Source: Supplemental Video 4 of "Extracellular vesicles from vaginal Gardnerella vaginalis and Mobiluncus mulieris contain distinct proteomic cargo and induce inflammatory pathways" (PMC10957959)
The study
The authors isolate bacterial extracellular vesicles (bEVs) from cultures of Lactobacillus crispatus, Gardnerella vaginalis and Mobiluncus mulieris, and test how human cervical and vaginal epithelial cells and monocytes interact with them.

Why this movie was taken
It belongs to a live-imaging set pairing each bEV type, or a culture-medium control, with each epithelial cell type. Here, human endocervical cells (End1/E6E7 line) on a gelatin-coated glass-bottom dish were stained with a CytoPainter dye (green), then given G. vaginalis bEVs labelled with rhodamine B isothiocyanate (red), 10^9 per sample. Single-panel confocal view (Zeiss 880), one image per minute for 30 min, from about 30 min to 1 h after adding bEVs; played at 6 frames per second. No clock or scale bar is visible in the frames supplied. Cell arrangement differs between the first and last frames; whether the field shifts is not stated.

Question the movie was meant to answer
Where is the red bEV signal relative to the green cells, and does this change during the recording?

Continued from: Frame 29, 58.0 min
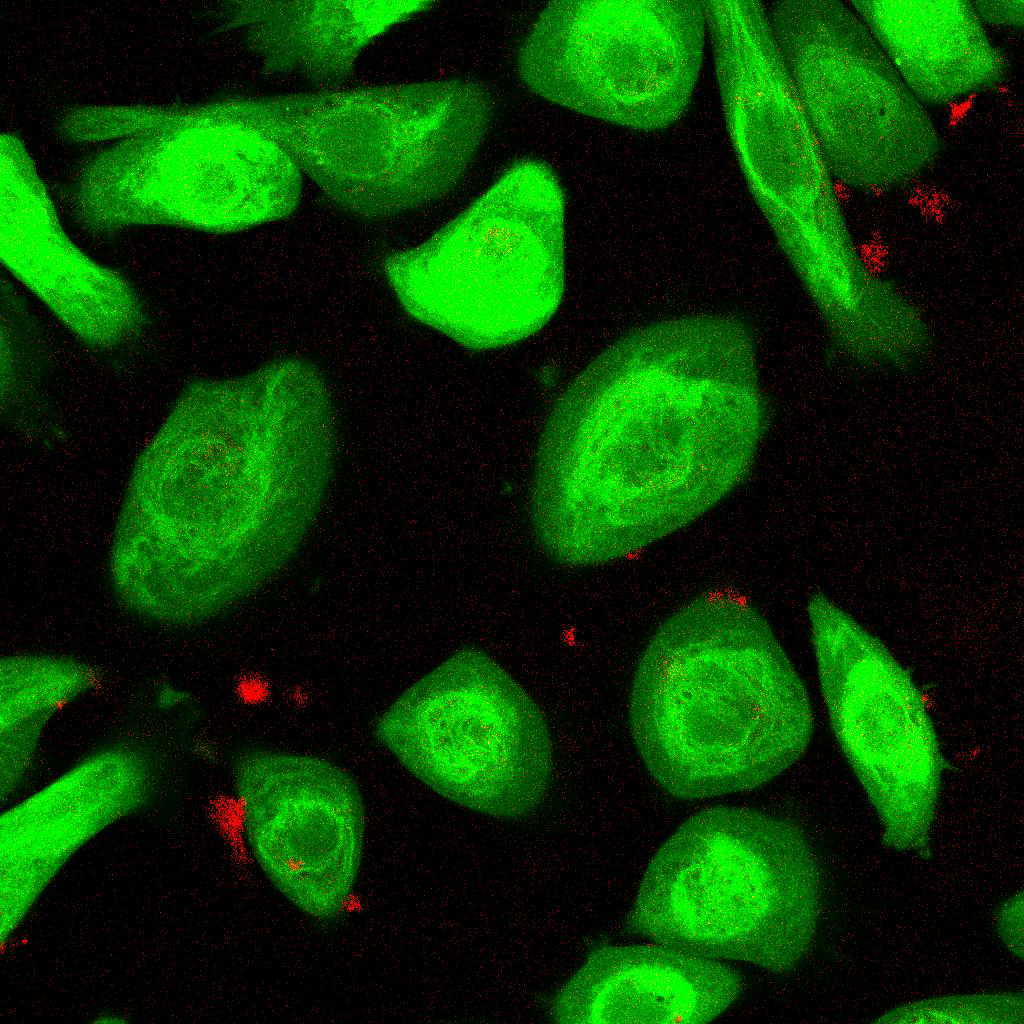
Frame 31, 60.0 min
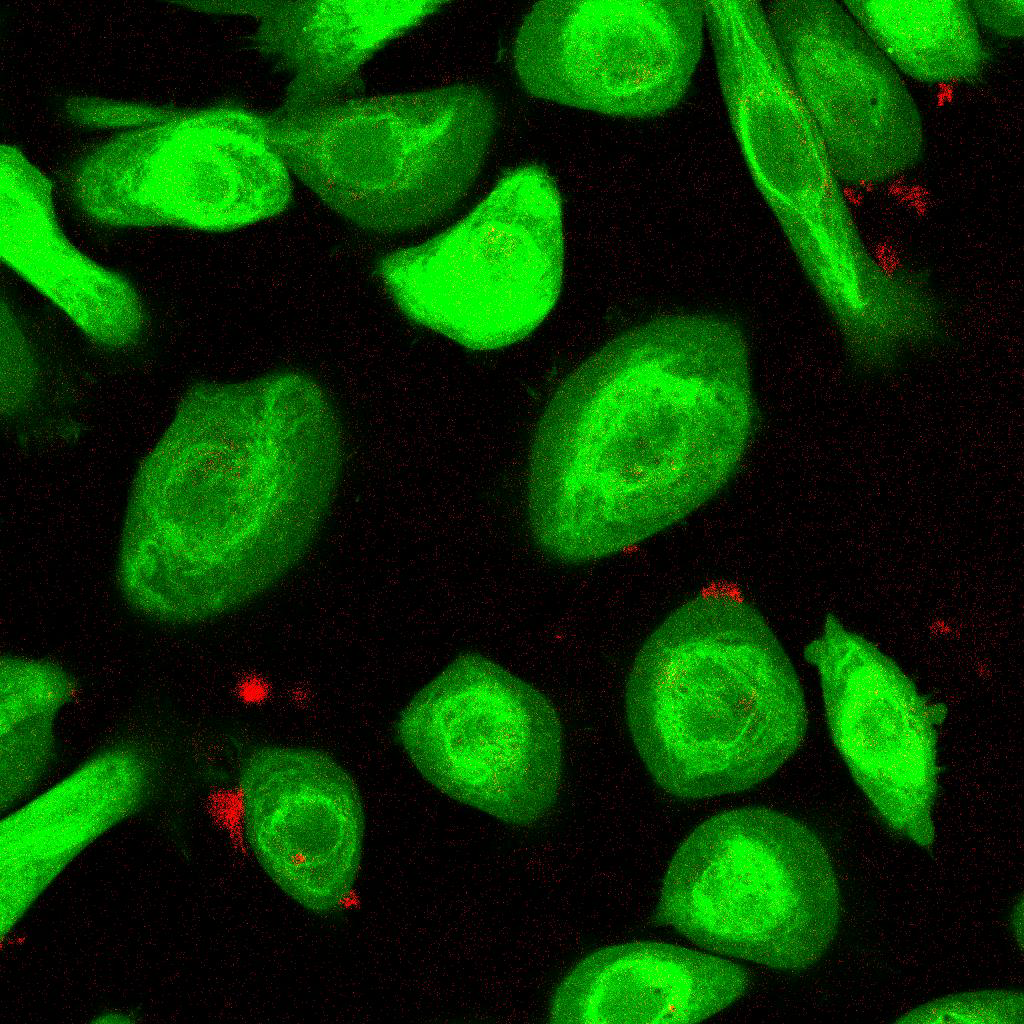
The round cell probably holds its bEV cap at the surface: the patch stands out again at the cell's blunt tip, extending past the margin and regaining part of its signal. Material drawn inside would not be expected to return to view beyond the edge, so the thinning at 58 min was more likely a focus or shape change than engulfment.

Edge-bound aggregates are still hauled with their cells. The upper round cell and its neighbour retreat with theirs, while the elongated cell's flank patch shifts slightly outward as its lamella spreads, fading further. Unattached material behaves differently: a patch in the central gap moves away by 59 min and is nearly gone at 60 min, and another appears beside a lower tapered cell at 59 min only, consistent with suspended aggregates.

The blebbing cell pushes out rounded lobes again and loses its bEV patch, while others appear nearby in open space. The central cells draw in their tails as their fronts advance.

The lower small cell's perinuclear spot persists at about two-thirds to three-quarters of its usual strength, and the bright upper cell's grains are now well below their 42 min peak. By one hour, most visible bEV signal is extracellular or edge-bound; the few perinuclear spots are compatible with earlier uptake, but no net increase is evident.

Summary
Endocervical epithelial cells crawl by protruding at the front, gripping the substrate and retracting the rear, and this motion sorts the bEV material around them. At 30 min, rhodamine-labelled patches, probably aggregates, already lay in gaps and on cell margins, and grains lay beside some nuclei. From 31–34 min, some aggregates moved with cell edges, and a new one appeared beside the lower small cell, touching it by 36 min. At 36–38 min, the spindle-shaped cell released one end and recoiled, then re-spread as an oval by 42–46 min. The long protrusion withdrew from about 42 min onward, losing its bEV chain by 48 min. The blebbing cell elongated into a spindle by 54 min, though its ends kept changing shape.

A compact clump near the protrusion stayed in place throughout, at steady brightness from about 35 min, while neighbouring cells moved, so cell migration rather than field drift or bleaching explains most of the rearrangement. Stringy material in the upper gap came and went between minutes while drifting, as suspended aggregates would. Perinuclear grains showed no net gain: those in the bright upper cell rose by about half to 42 min, then fell to under a third of their starting signal by 60 min, and focus may contribute to both.

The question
Most visible bEV signal is outside cells or at their margins throughout (30, 38, 46, 54 and 60 min), with smaller amounts beside some nuclei. Its position changes: edge-bound aggregates travel with cells, while others stay fixed, arrive or disappear. No aggregate is clearly seen entering a cell. Two faint patches that cells overlapped stayed put as the cells moved, so they lay on the substrate. The lower small cell's spot is visible at 30 min and still there at 60 min, somewhat dimmer in the last three minutes.

The medium-control movie of the same cell type shows no bright extracellular patches, which supports reading those here as bEV material, but some of its cells do contain dim perinuclear grains. The faint grains here therefore cannot be assigned to bEVs; the lower small cell's spot and the bright upper cell's cluster stand out more, although display settings may differ between movies. The movie answers the location question partly. Uptake before 30 min is plausible: other labelled bacterial vesicles reach early endosomes of intestinal epithelial cells within 30 min (PMC4972321), and G. vaginalis vesicles adhere to and enter vaginal epithelial cells when examined at 24 h (PMC8593039). But a single plane cannot separate internal from surface signal, and individual bEVs are probably unresolved.

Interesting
Cells may gather bEV aggregates on their surfaces. The lower small cell picks up a patch on one flank at 34–36 min and carries it to 60 min, and gains another at its opposite margin from 46–48 min, larger by 60 min. Confidence is moderate for attachment, low for active collection. Membrane labelling with z-stacks, and adhesion or actin inhibitors, would test this.

The lower small cell's perinuclear spot stays compact for 30 min and moves with the cell. It could be a late endosome or lysosome that degrades cargo slowly. Confidence is low. LAMP1 or LysoTracker co-imaging, with unlabelled-bEV and free-dye controls, would test this.

The blebbing cell goes from rounded to spindle-shaped, with blebs returning at intervals. It may be recovering from stress or re-spreading after division; survival to 60 min argues against rapid death. G. vaginalis vesicles have been reported to cause blebbing in vaginal epithelial cells (PMC8593039), but this cell was already blebbing when the recording began. I am confident of the shape change, not its cause. Longer imaging from before bEV addition, with chromatin and caspase reporters and medium controls, would separate these and show whether bEVs contribute.

